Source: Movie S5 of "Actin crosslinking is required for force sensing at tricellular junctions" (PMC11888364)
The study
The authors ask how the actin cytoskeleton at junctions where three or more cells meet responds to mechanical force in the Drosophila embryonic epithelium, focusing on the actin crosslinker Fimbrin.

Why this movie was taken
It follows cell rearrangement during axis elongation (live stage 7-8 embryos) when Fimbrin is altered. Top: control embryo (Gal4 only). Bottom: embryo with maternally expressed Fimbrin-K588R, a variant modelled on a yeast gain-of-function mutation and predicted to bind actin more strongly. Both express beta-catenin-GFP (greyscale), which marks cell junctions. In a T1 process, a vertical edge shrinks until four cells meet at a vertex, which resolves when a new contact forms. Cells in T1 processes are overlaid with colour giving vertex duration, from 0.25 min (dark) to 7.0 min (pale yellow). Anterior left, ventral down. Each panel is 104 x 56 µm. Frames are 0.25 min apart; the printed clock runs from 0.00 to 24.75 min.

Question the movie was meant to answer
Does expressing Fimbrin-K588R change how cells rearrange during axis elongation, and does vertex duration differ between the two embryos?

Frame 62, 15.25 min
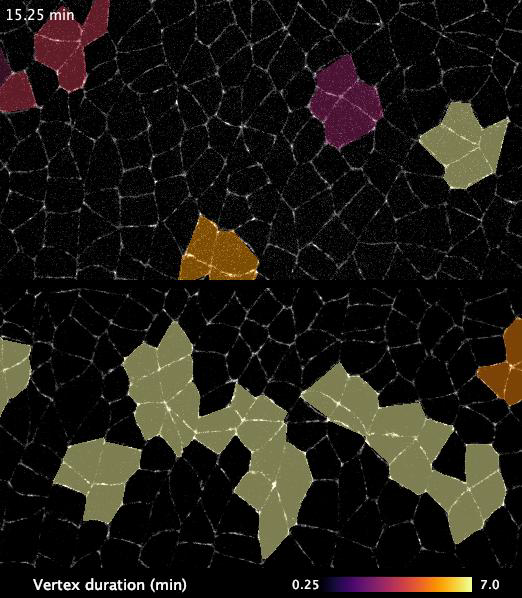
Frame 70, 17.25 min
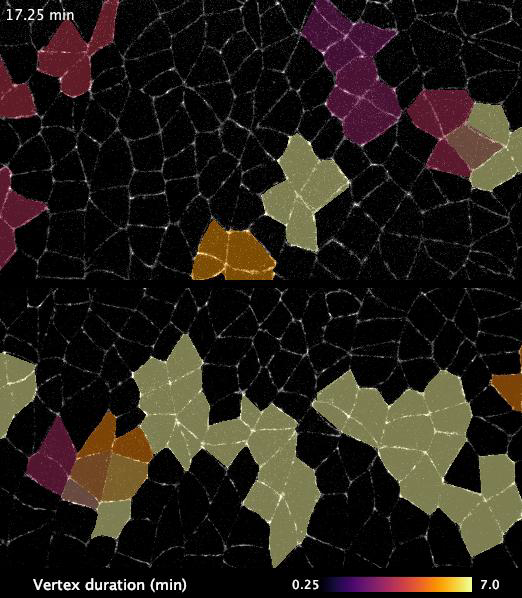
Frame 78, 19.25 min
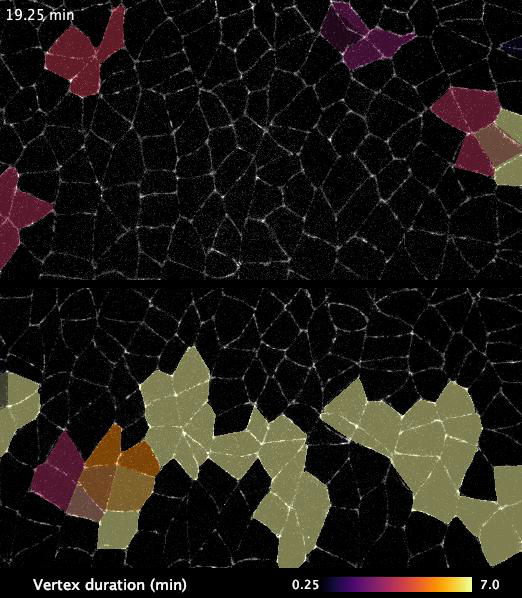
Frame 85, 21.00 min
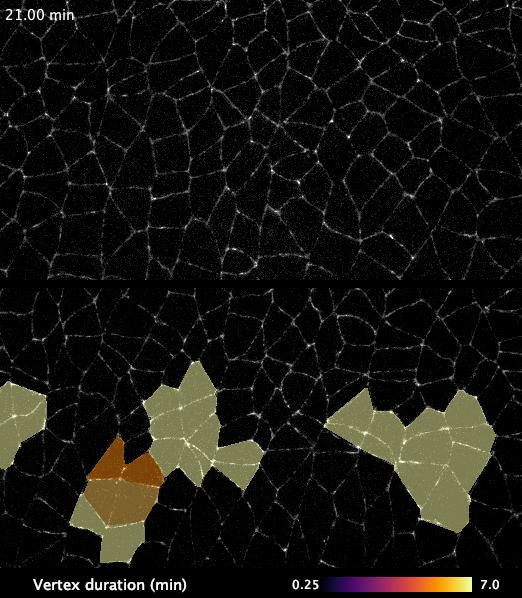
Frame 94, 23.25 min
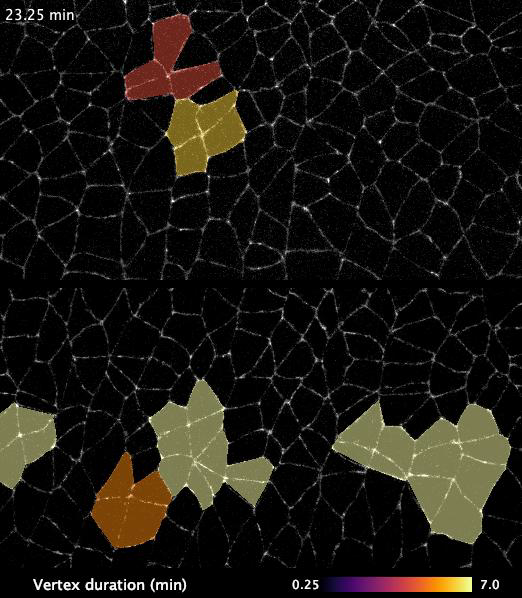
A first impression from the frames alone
One junction point between two stalled groups persists as a pivot for more than 9 min. Seen: the anterior and posterior arms of the cluster meet at a β-catenin-bright point that stays compact from about 15.25 min to the last frame. Several edges radiate from it, including long edges from unmarked cells to the anterior. It remains after the anterior arm loses its overlay at about 24.25 min. Inference: this may be a higher-order, rosette-like vertex anchoring both groups. If so, the chain of stalled T1s could be one mechanical unit held by a single strong node, not several independent stalls. The exact number of cells meeting there is not certain at this resolution.

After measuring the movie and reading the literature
Stalled four-cell junction grows into six-cell cluster
In one embryo with an overactive actin crosslinker, a stuck meeting point of four cells drew in two more neighbours and was still clustered when the movie ended; whether it holds the neighbouring stalled groups in place is untested.

First, what could not be tested. Whether this junction holds two stalled groups together needs ablation or a tension or myosin readout there; the movie has only beta-catenin. That claim remains untested. What follows concerns one site in one embryo.

The junction is real. It can be followed from frame 62 to the end, with the same six cells around it in frames 37-100. At 1 um, 19 of 24 sampled frames gave five or six cells and five gave four. A stricter automatic track covers only frames 36-75 and then breaks, and six cells fell within 1 um in 3% of its detections. The break overlaps a dim edge lost by segmentation and a loosening of the core, so continuous compactness rests on the eye.

It began earlier than described. Its upper part is a stalled four-cell vertex coloured from 4.50 to 13.00 min, while edges just ventral to it shortened. The radius needed to enclose all six cells fell from 13-15 px to 5 px between frames 28 and 64. It is therefore best described as a rosette-like cluster built on a stalled T1. It is not one point: two vertices lie 1-2 um apart, joined by a contact that opens and closes without growing. Its brightness is largely converging edges and, late on, overlay outlines.

The colour overlay cannot date its fate. At 13.25 min five cell-sized patches of overlay vanish in a single frame, against at most two in any other step of that panel. I therefore withdraw the suggestion that the vertex lost its colour because it became a rosette.

Nor is such a site specific to K588R. A control site lasts 10.75 min. Automated counts of clusters lasting 9 min or more are 8 in K588R, 1 in control, 3 in wild type and 5 in Fimbrin mutants, one embryo each. The last two were not checked by eye. No genotype effect follows.

The paper reports slow four-cell vertices, near-normal edge contraction and more junctional myosin in K588R, but fewer rosettes, which speaks against rosettes as the general basis of stalling. Its methods already count edges that pass through a four-cell vertex into a rosette. The nearest opened paper shows multi-vertex rosette cores and stuck rosettes in sdk mutants; others report vertices persisting up to 40 min and collapsing contacts, and model fourfold vertices growing into rosettes. What remains is one worked example of a known kind of event.

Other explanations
1) One mechanical node anchoring both arms. The needed tests (ablation, myosin or tension at the site) cannot be run here. For: adjacency only. Weakly against: the posterior arm is marked only from frame 60 and the anterior loses its overlay at 98 with the node intact. Overlay timing is a poor readout (see 4). ~0.1, essentially untested.
2) Ordinary three-cell vertices passing through. Against: same six cells. For: the core is several nearby vertices, not one. ~0.05 as a procession; as a standing cluster of vertices it is accepted.
3) Abortive resolution: a 1-2 um contact forms (frames 64-84), does not elongate and partly closes. Near the resolution limit. ~0.4; compatible with the best explanation.
4) Overlay artefact. TRUE for the loss of colour at 13.25 min: five cell-sized patches (23,927 px) switch off in that single frame, against at most two patches in any other K588R frame step. So the end of the node's colour cannot be read as resolution or as reclassification to a rosette. False for the geometry, which is visible without overlay.

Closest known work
Nearest: PMC6894751 (Sidekick 2019; passages read): rosette centres are several separable tricellular vertices joined by very short junctions, and rosettes accumulate and get stuck in sdk mutants. Same: multi-vertex core and persistence. Differs: loss of an adhesion protein.
PMC4775222 (2016; passages read): vertices persist 10-40 min in cytochalasin D (32/47), and new edges collapse back after dorsal/ventral ablation. Differs: drug or ablation.
PMC11500814 (2024 theory; passages read): stalled fourfold vertices can develop into rosettes; cites 15-40 min persistence. Same sequence, modelled.
PMC11888364 (source, read): slow 4-cell vertices and rosette counts.
Left as new: only a single worked example in a K588R embryo.

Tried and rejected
WITHDRAWN from my first version: that the stalled T1 left the coloured set by becoming a rosette, so vertex duration is understated, and that the 13.25 min colour loss shows the arms are uncoupled. The overlay switches off in a batch at that frame. Also corrected: I had called one K588R track a fixed-pixel artefact; redrawn from its stored positions it follows a site, so the fault was my drawing. Six-cell track counts (control 0, K588R 5 of >=8 frames) and the under-overlay fractions are too noisy to use. First segmentation runs failed or oversegmented. Radius script stopped after frame 64. Match to Fig. S7F failed.

